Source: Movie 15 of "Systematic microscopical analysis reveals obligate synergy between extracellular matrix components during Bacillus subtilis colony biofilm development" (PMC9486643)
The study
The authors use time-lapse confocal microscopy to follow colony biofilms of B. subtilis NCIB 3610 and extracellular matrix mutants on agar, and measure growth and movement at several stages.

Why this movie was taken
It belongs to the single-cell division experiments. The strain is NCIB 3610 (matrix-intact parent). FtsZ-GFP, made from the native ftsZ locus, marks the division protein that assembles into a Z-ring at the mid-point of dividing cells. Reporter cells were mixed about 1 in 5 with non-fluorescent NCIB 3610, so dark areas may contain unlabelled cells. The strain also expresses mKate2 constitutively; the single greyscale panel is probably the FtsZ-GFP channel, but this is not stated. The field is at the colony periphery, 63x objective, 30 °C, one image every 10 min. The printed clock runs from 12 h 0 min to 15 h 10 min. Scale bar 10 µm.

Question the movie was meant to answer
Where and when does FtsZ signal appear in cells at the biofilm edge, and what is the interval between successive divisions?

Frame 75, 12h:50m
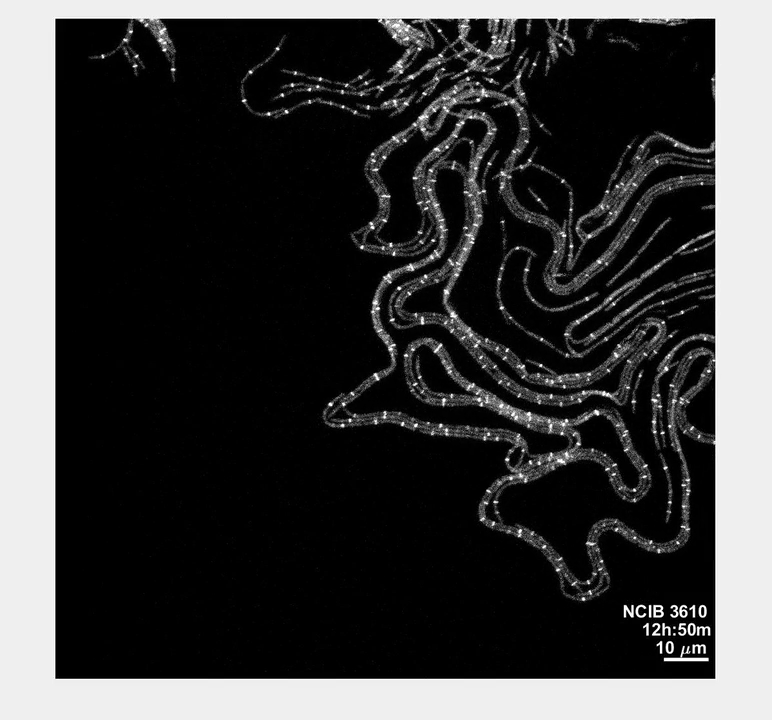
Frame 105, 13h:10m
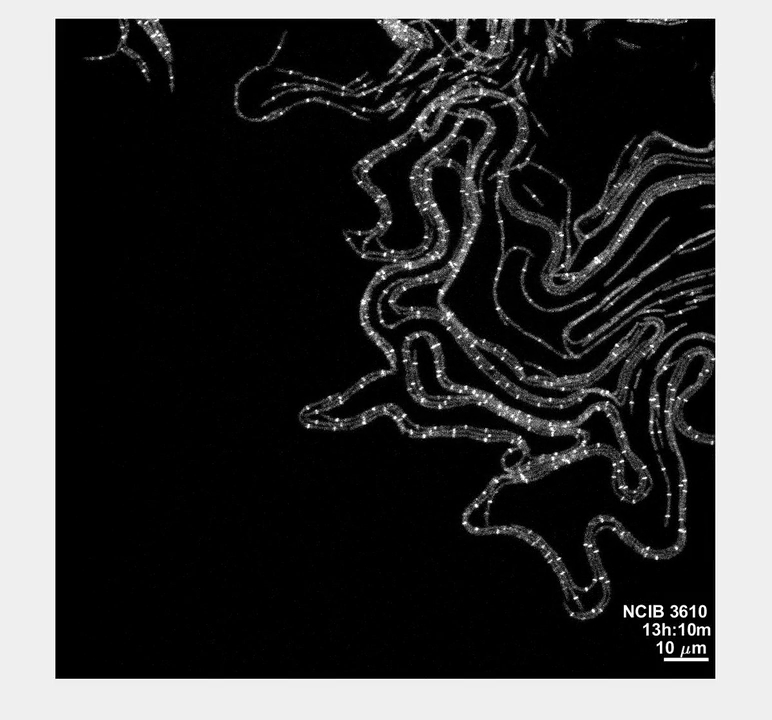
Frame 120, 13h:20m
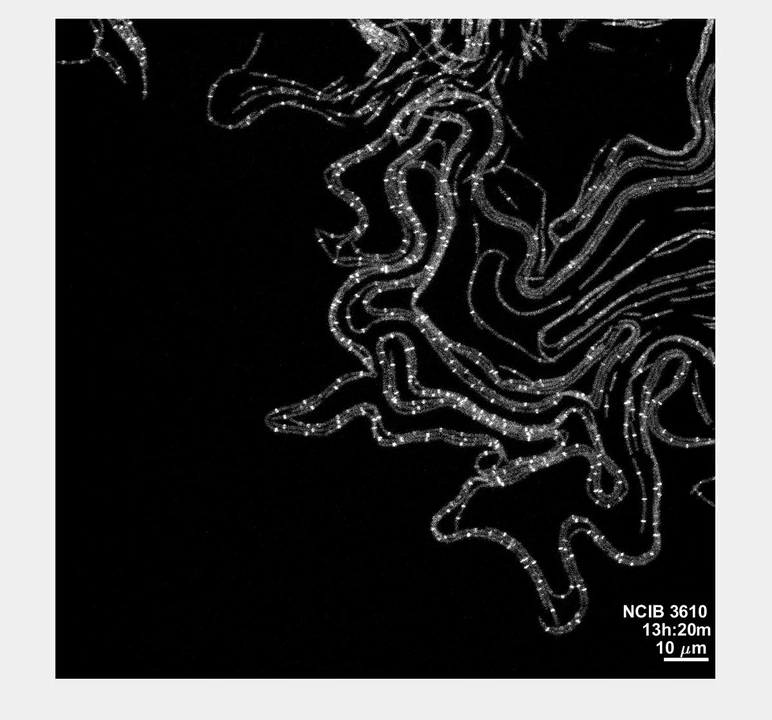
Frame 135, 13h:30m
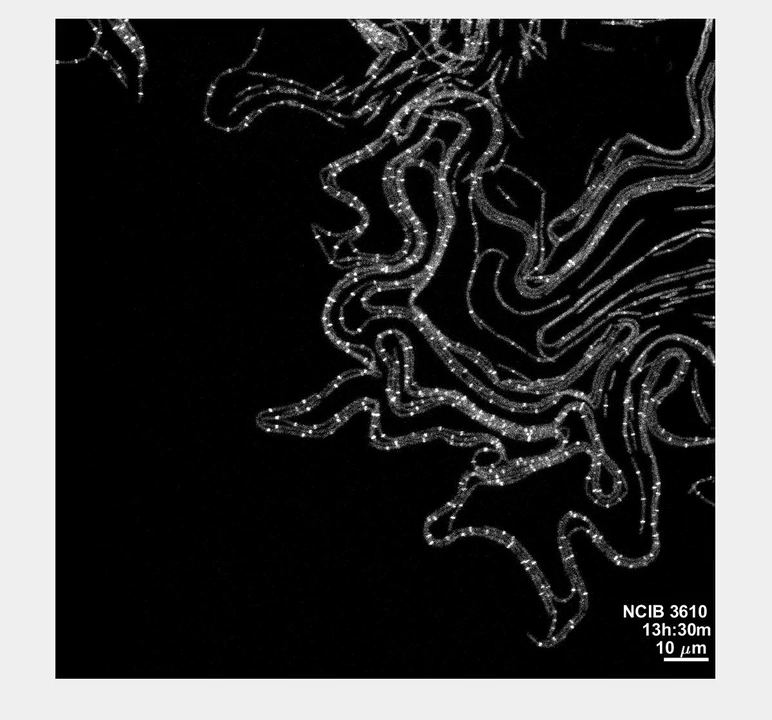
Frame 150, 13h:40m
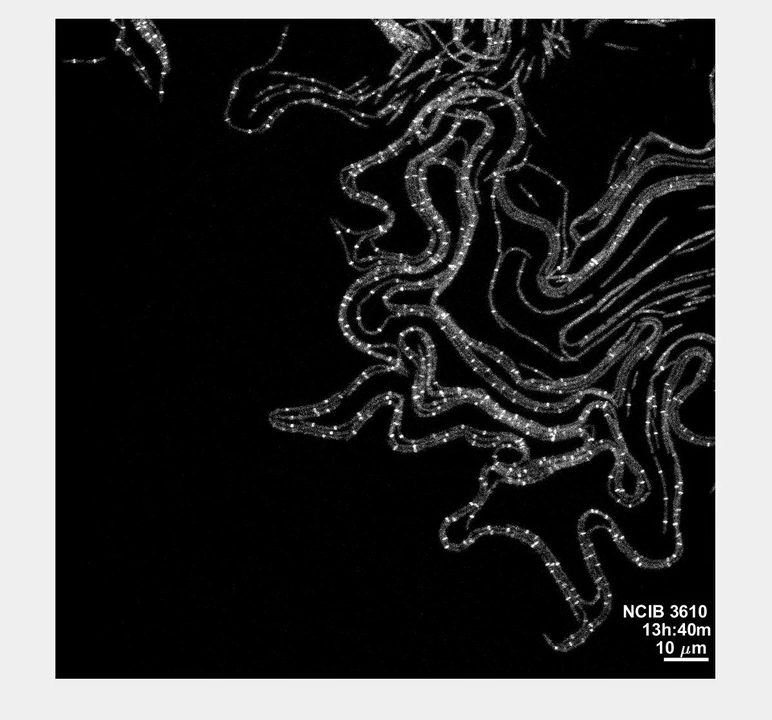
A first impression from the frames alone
Z-rings thin out from the inside toward the margin, as if a division-arrest front were following the edge. Seen: thin inner chains carry fewer rings by about 14:10. The thick hairpin keeps many rings at 13:40 but loses most by 15:10. Outer chains and the squeezed middle-loop apex still have rings at the end. This order suggests a moving boundary between dividing and arrested cells only a few tens of µm behind the margin, rather than a whole-field stop. Inference: local nutrient depletion or a quorum or starvation signal could set the boundary. In a colony still only a few strands thick, such a narrow dividing zone would be notable.

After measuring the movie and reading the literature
Division rings vanish inside first, edge last
In one movie of a trimmed, covered Bacillus colony, cells behind the edge lost their division rings before cells at the edge did, and the band that kept rings narrowed late as one leading tip slowed; the cause was not tested, but a shortage of oxygen or food in this mount is a likelier reason than a normal growth boundary.

Limits first: this is one field of one FtsZ movie, and its cause was not tested. There is no second FtsZ movie, no open-chamber control, and no measure of oxygen, nutrients or elongation.

Dividing bacteria build FtsZ into a ring at mid-cell. The first reader saw rings vanish from the inside outward, and that order is real here. Between 12:50 and 15:10, ring density fell in all five depth bins beyond 6 um, most in the deepest (6.1 to 0.7 per 100 um2), while the outermost 6 um stayed near 13; a stricter threshold shows a small final dip there too. Across 100 tiles, depth tracks loss (rank correlation -0.61), and bundle thickness and brightness alone do not. Rings fell on six of six inner chains followed. Brightness loss is strongest at the margin, where rings persist, so fading is not the main cause; sharpness drops about 25% at 20-32 um, so focus may add a little there.

A smoothly moving front is less secure. Half-fall times are not monotonic and overlap in the outer 28 um. The half-density depth stays at 30-38 um until 14:30, then drops to 20 and 14 um: deep loss first, then fast loss almost to the edge. Two of six inner chains gained rings around 40-60 min, and one kept two until about 160 min. So the interior was not simply finished at the start.

The mount is my preferred cause, at about 60%, by inference. The colony was cut to about a quarter, most agar removed, and sealed under a gas-permeable coverslip to help oxygen supply. The one tracked tip is nearly still after mounting, reaches about 2.5 um per 10 min, then slows to about 1.2. Open-chamber wild type advances at 4.25 um/min, about seventeen times faster, and would need a band of about 330 um at a 54 min division time. Two of two open-chamber movies measured, tapA and tasA, show speed declining over hundreds of um. But they are mutants, they show motion rather than division, and the paper reports restricted movement inside wild-type colonies even in the open chamber. A normal narrow zone, crowding and light damage therefore remain open.

The paper states peripheral growth and uses this movie for division intervals; Fig. 4A appears to show this field with fewer inner rings, uncommented. Of the papers I opened, the source is closest; what remains new is only the depth-by-time ring count. The deciding tests are the other archived fields, if they can be obtained, and this strain in the open chamber.

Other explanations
1. Normal narrow dividing zone at an undisturbed margin (first reader): about 15%. For: depth order; paper's peripheral growth. Against: 4.25 um/min open-chamber expansion, 2 of 2 open mutant movies with wide motion, late collapse. Untested in open-chamber wild type.
2. Light damage or bleaching as main cause: about 10%. For: brightness falls over the movie, late general slowing. Against: illumination is uniform and the margin fades most but keeps rings. Untested: no lower-dose control.
3. Crowding or jamming of folds: about 10%. For: interior near-still; paper reports restricted movement inside wild-type colonies; thickness keeps a small coefficient (+0.20) in the joint fit. Against: that coefficient is towards later loss, and labelled thickness alone does not predict loss (0.09). About 4 in 5 cells are unseen, so real crowding is unmeasured.
4. Focus or projection: about 3%. For: sharpness falls about 25% at 20-32 um. Against: maximum projection of z-stacks; other deep bins keep sharpness; thin chains lose rings in place.
5. Quorum or developmental signal: about 2%, no data.

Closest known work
Nearest opened: PMC9486643 (source). Same: growth is at the periphery. Different: it does not measure ring density by depth or time. What is left as new is only that measurement, in one field.
PMC12919227 (opened, passages): theory of nutrient depletion slowing nonmotile populations, discusses B. subtilis; no division marker.
Not opened (titles or abstract openings only): PMC12106844, E. coli colony expansion set by mechanics rather than radial nutrient gradients; PMC6613138, pulcherrimin and growth arrest of B. subtilis biofilm; PMC7921118, antibiotic depletion of FtsZ disintegrates early rings. PMC4213440 could not be read.
No search hit maps Z-rings across a colony edge.

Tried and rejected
First spot detector marked chain texture. Optical flow understates fast tips, so one tip was tracked. Left-only tip position falsely suggested a sudden stop. First tasA flow used a wrong pixel size, redone in a check. One script returned nothing. Correction to my first draft: four other movies were opened, not five; wild-type open-chamber Movie 8 was not among them and no calls remain. Also withdrawn: that inner cells had already stopped dividing at the start, and that ring loss times local growth arrest. Margin distance uses labelled cells only, so true depth may be larger.

